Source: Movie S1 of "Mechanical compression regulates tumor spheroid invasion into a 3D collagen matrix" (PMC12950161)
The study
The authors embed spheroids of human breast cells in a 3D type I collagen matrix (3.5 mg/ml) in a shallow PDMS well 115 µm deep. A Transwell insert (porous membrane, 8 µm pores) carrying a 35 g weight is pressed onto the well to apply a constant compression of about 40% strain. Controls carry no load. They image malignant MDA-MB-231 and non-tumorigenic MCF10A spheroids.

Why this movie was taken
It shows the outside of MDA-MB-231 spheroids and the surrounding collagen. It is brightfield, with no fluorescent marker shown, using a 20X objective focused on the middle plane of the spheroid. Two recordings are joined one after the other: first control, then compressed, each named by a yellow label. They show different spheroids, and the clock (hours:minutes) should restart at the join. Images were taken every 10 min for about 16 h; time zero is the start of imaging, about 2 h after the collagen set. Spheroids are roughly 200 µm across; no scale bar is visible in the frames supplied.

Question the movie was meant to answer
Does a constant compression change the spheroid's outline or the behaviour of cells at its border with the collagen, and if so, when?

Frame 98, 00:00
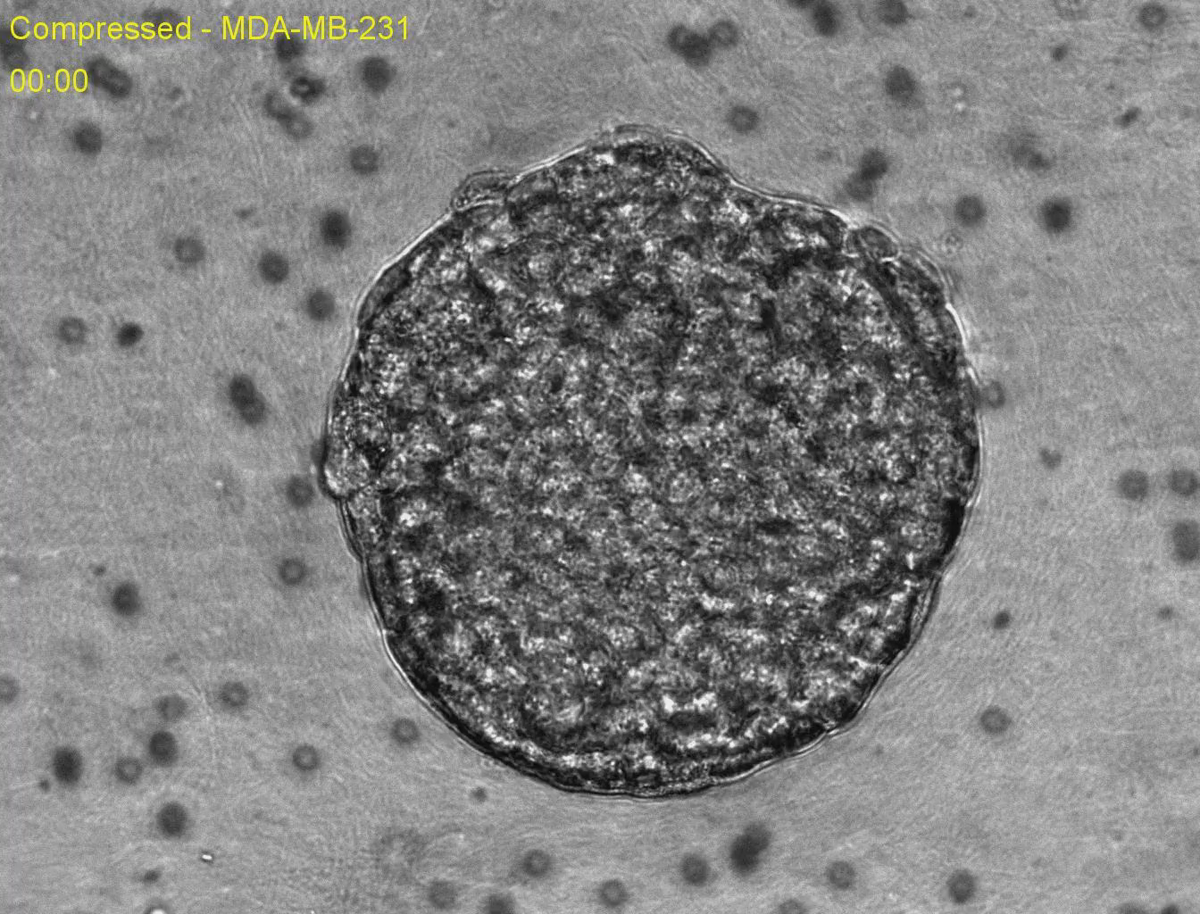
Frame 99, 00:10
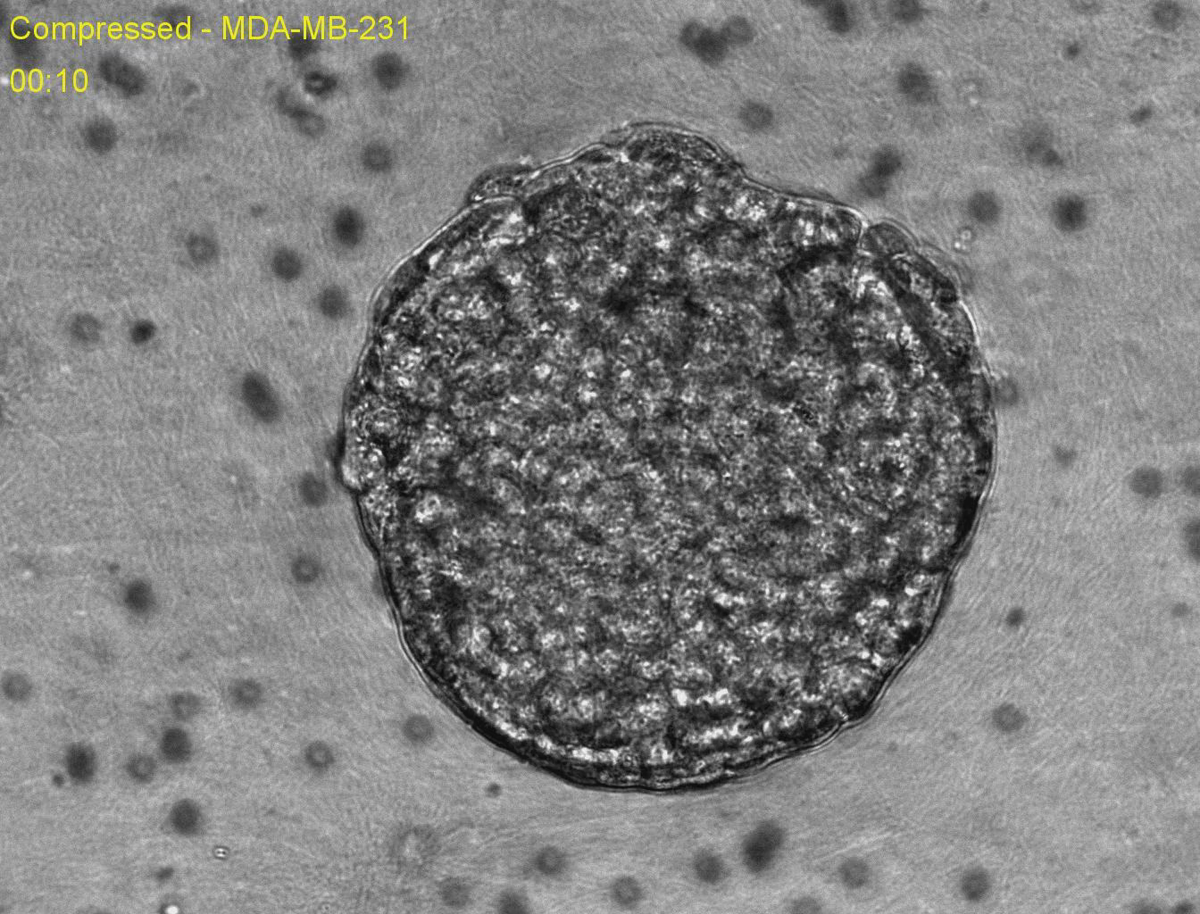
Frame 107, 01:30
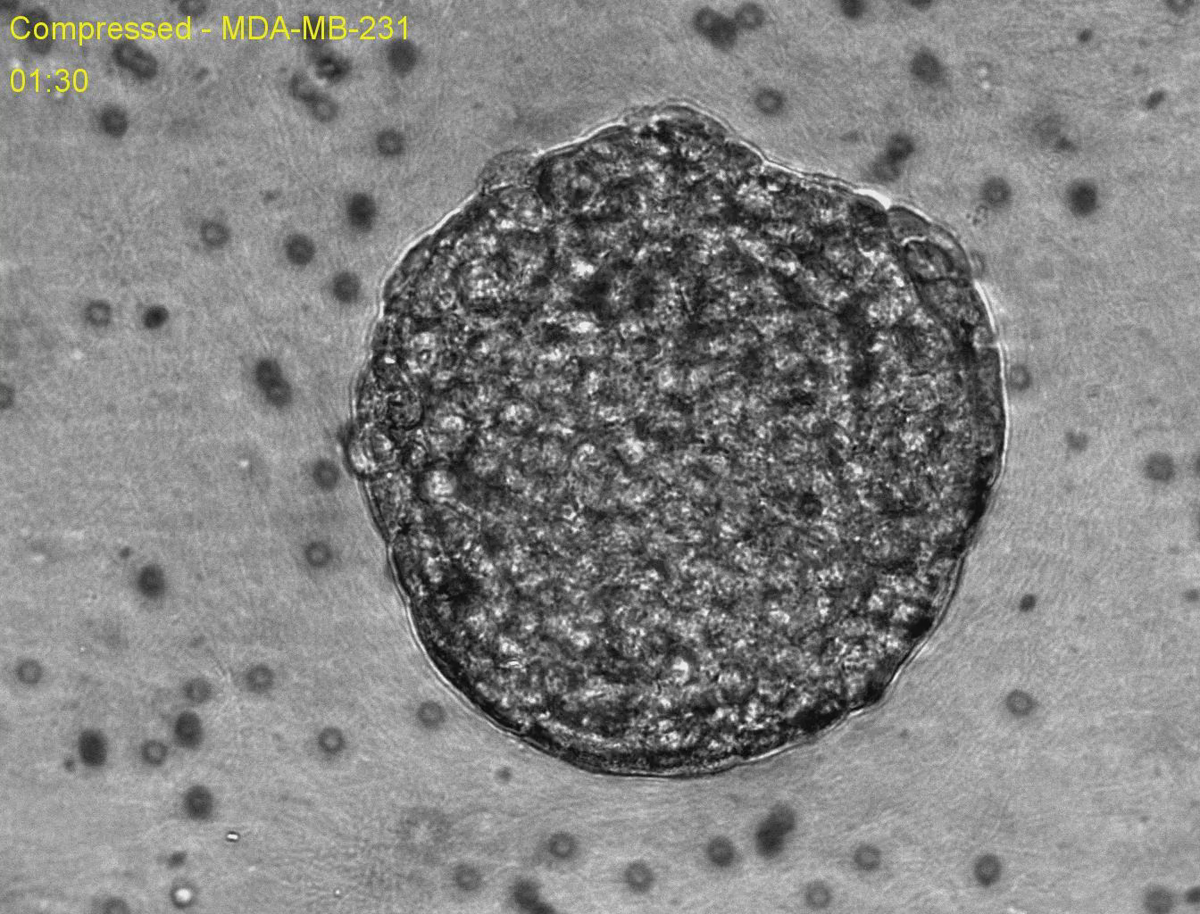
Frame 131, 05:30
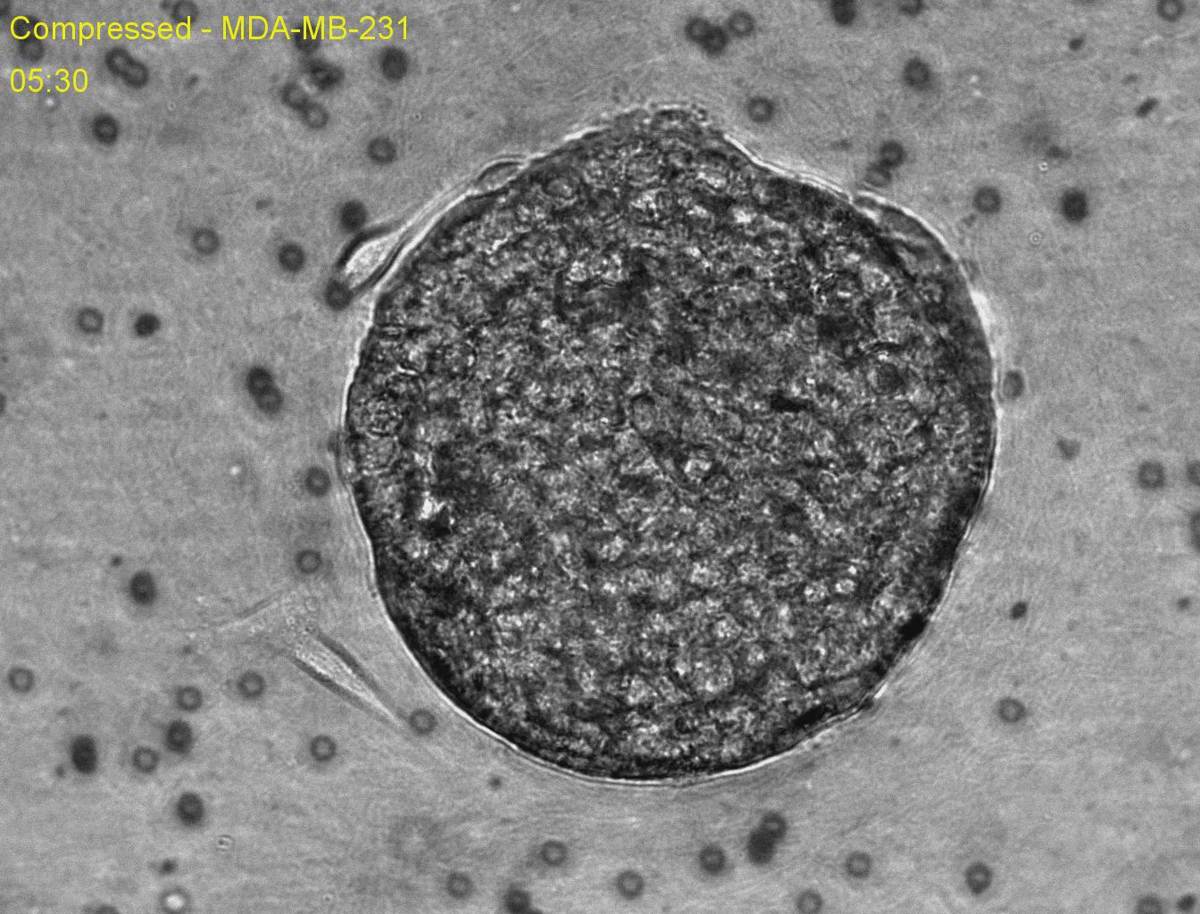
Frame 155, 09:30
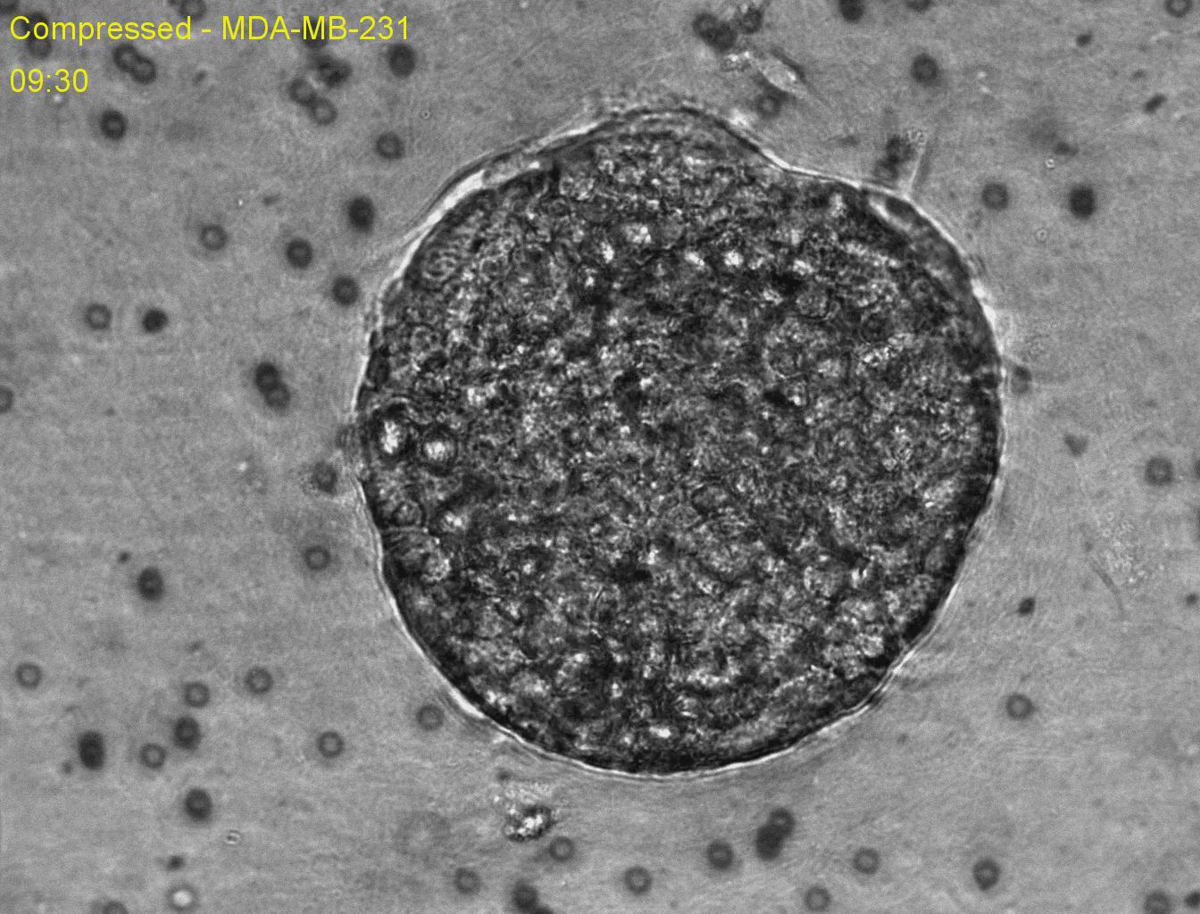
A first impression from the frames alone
One border site, marked by a bulge before any invasion, is used for exit again and again. Seen: a small bulge sits on the left flank at 00:00-03:50. A fan emerges at about the same height at 04:40. A broad cell with a bright round body protrudes there from 10:10, the pair springs off at 11:20-11:30, and a granular, blebby cluster occupies the site from 14:10-14:20. Much of the lower-right border stays closed over the same period. Inference: escape may depend on an early local weakness (poor contact, strained gel, an injured border cell), with each exit opening the gel for the next. If so, load would select sites as well as raise the overall rate. One site in one spheroid could be chance.

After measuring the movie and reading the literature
First escaping cell arrived from elsewhere, unseen in brightfield
In one squeezed tumour ball, cells did leave more than once near an early bulge, but the first to leave there was not the bulge cell: it came from further up the flank, with an arm outside at least 70 minutes before brightfield showed it, and whether the spot itself was special stays unsettled.

First, what could not be tested: whether exit sites follow starting bulges needs many compressed spheroids, and whether a track is reused needs depth and collagen images. Only one compressed malignant spheroid is supplied, so the first reader's cause cannot be judged.

The sequence is largely real. A rounded cell bulges at 180-183 degrees at the start. About three cells and a late granular cluster then leave or gather within 165-197 degrees. The first fan, at 04:40, lies about 24 um below the bulge, and a fan on a bulge-free stretch came earlier. With drift corrected and pores masked, the bulge window is moderately busy: 31% of equal windows match or beat it, and I found no positive link between starting border height and later activity.

Movie S4 is the GFP channel of the same spheroid. The bulge cell shows no label, whereas the first fan does. Its dim arm is outside the border from 03:30 for certain and probably from 03:10, against a fan at 04:40; a steady glow elsewhere on the border makes the earliest points less secure. Brightfield shows nothing there at 03:00-04:10. The body then moves from the upper flank past 160-170 degrees at 04:10 to 190-200 at 04:40. So this cell was not the bulge cell. That the arm lay out of focus is inferred; it may simply be thin.

Some results go against dismissing the site. The arm first shows at the bulge angle, and a second labelled cell leaves at 180-182.5 degrees at 10:30. That makes 2 of 4 clear labelled exits near the bulge, about a 0.02 chance if random, but with a window chosen afterwards. Nor does GFP generally precede brightfield: a clear lead is seen in 1 of 4. One other labelled cell, at 284-298 degrees, lacks a crisp brightfield image, while the one at 322-330 is sharp in both at once.

The paper counts invading cells and outlines them and uses GFP for motility (Fig 2); its z-series shows invading cells at several heights. It does not report exit positions. Arms preceding bodies are known (PMC10605924); what is left is one cell's sideways journey to its arm under compression.

Verdict: repeated exits partly confirmed; the bulge cell is ruled out as the first fan; an easy exit point is neither shown nor excluded; selection of sites by load is untested.

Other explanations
R1, easy exit point or reused track (about 0.3). For: about 3 cells plus a cluster at 165-197 deg; 2 of 4 clear labelled exits there. Against: 31% rank; first fan's body came from elsewhere; closed-looking border between about 05:30 and 09:20; no collagen image.
R2, projection and focus shape what is seen (about 0.5, compatible with the above). For: arm in GFP at least 70 min before brightfield; a labelled cell at 284-298 deg has no crisp brightfield counterpart; Fig S5 shows invading cells at several heights. Against: the labelled cell at 322-330 deg is sharp in both channels at once, and the 10:30 cell shows no clear GFP lead (brightfield was already active there). A clear lead is therefore 1 of 4.
R3, spreading along PDMS or membrane (about 0.25 for some cells). For: broad flat fans. Against: no depth data.
R4, injured bulge cell (about 0.05). For: late granular debris. Against: bulge cell looks intact and re-integrates.
R5, drift or segmentation artefact (under 0.05): drift corrected, fan in both channels.

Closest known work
Nearest: PMC10605924 (opened, passages): cancer spheroids, including MDA-MB-231BO, send 30-100 um arms through small basement-membrane holes into collagen, and the body follows. Same: arm before body. Left as new: only this one cell's sideways travel to its arm, under compression; no mechanism.
PMC13768457 (opened, passages): peripheral aggregates of MDA-MB-231 spheroids become invasive sites (9/9); matrix and substrate migration not separable. Differs: multicellular, no load; no such link shown here.
PMC4791242 (opened, passages): motility at spheroid surfaces; tracks for followers presumed. Differs: HT1080, radial motion at the edge.
PMC12950161 (source, opened); PMC10350096 its preprint (listed only). PMC9110550 (abstract opening only): collagen channels.

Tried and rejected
First drift script gave no output, rerun. First polar map distorted by pores; pores masked in a check, though bands near 120 and 295 deg persist. The negative bulge-activity correlation is not read as a real effect. Bulge cell as the first fan: rejected, no GFP. Bright body of 10:00-11:30 as the GFP+ cell: rejected, it is off the border at 11:30 while the GFP cell stays. A general claim that brightfield misdates exits was narrowed: clear lead in 1 of 4 labelled exits. S5, S6 not opened (MCF10A fluorescence).

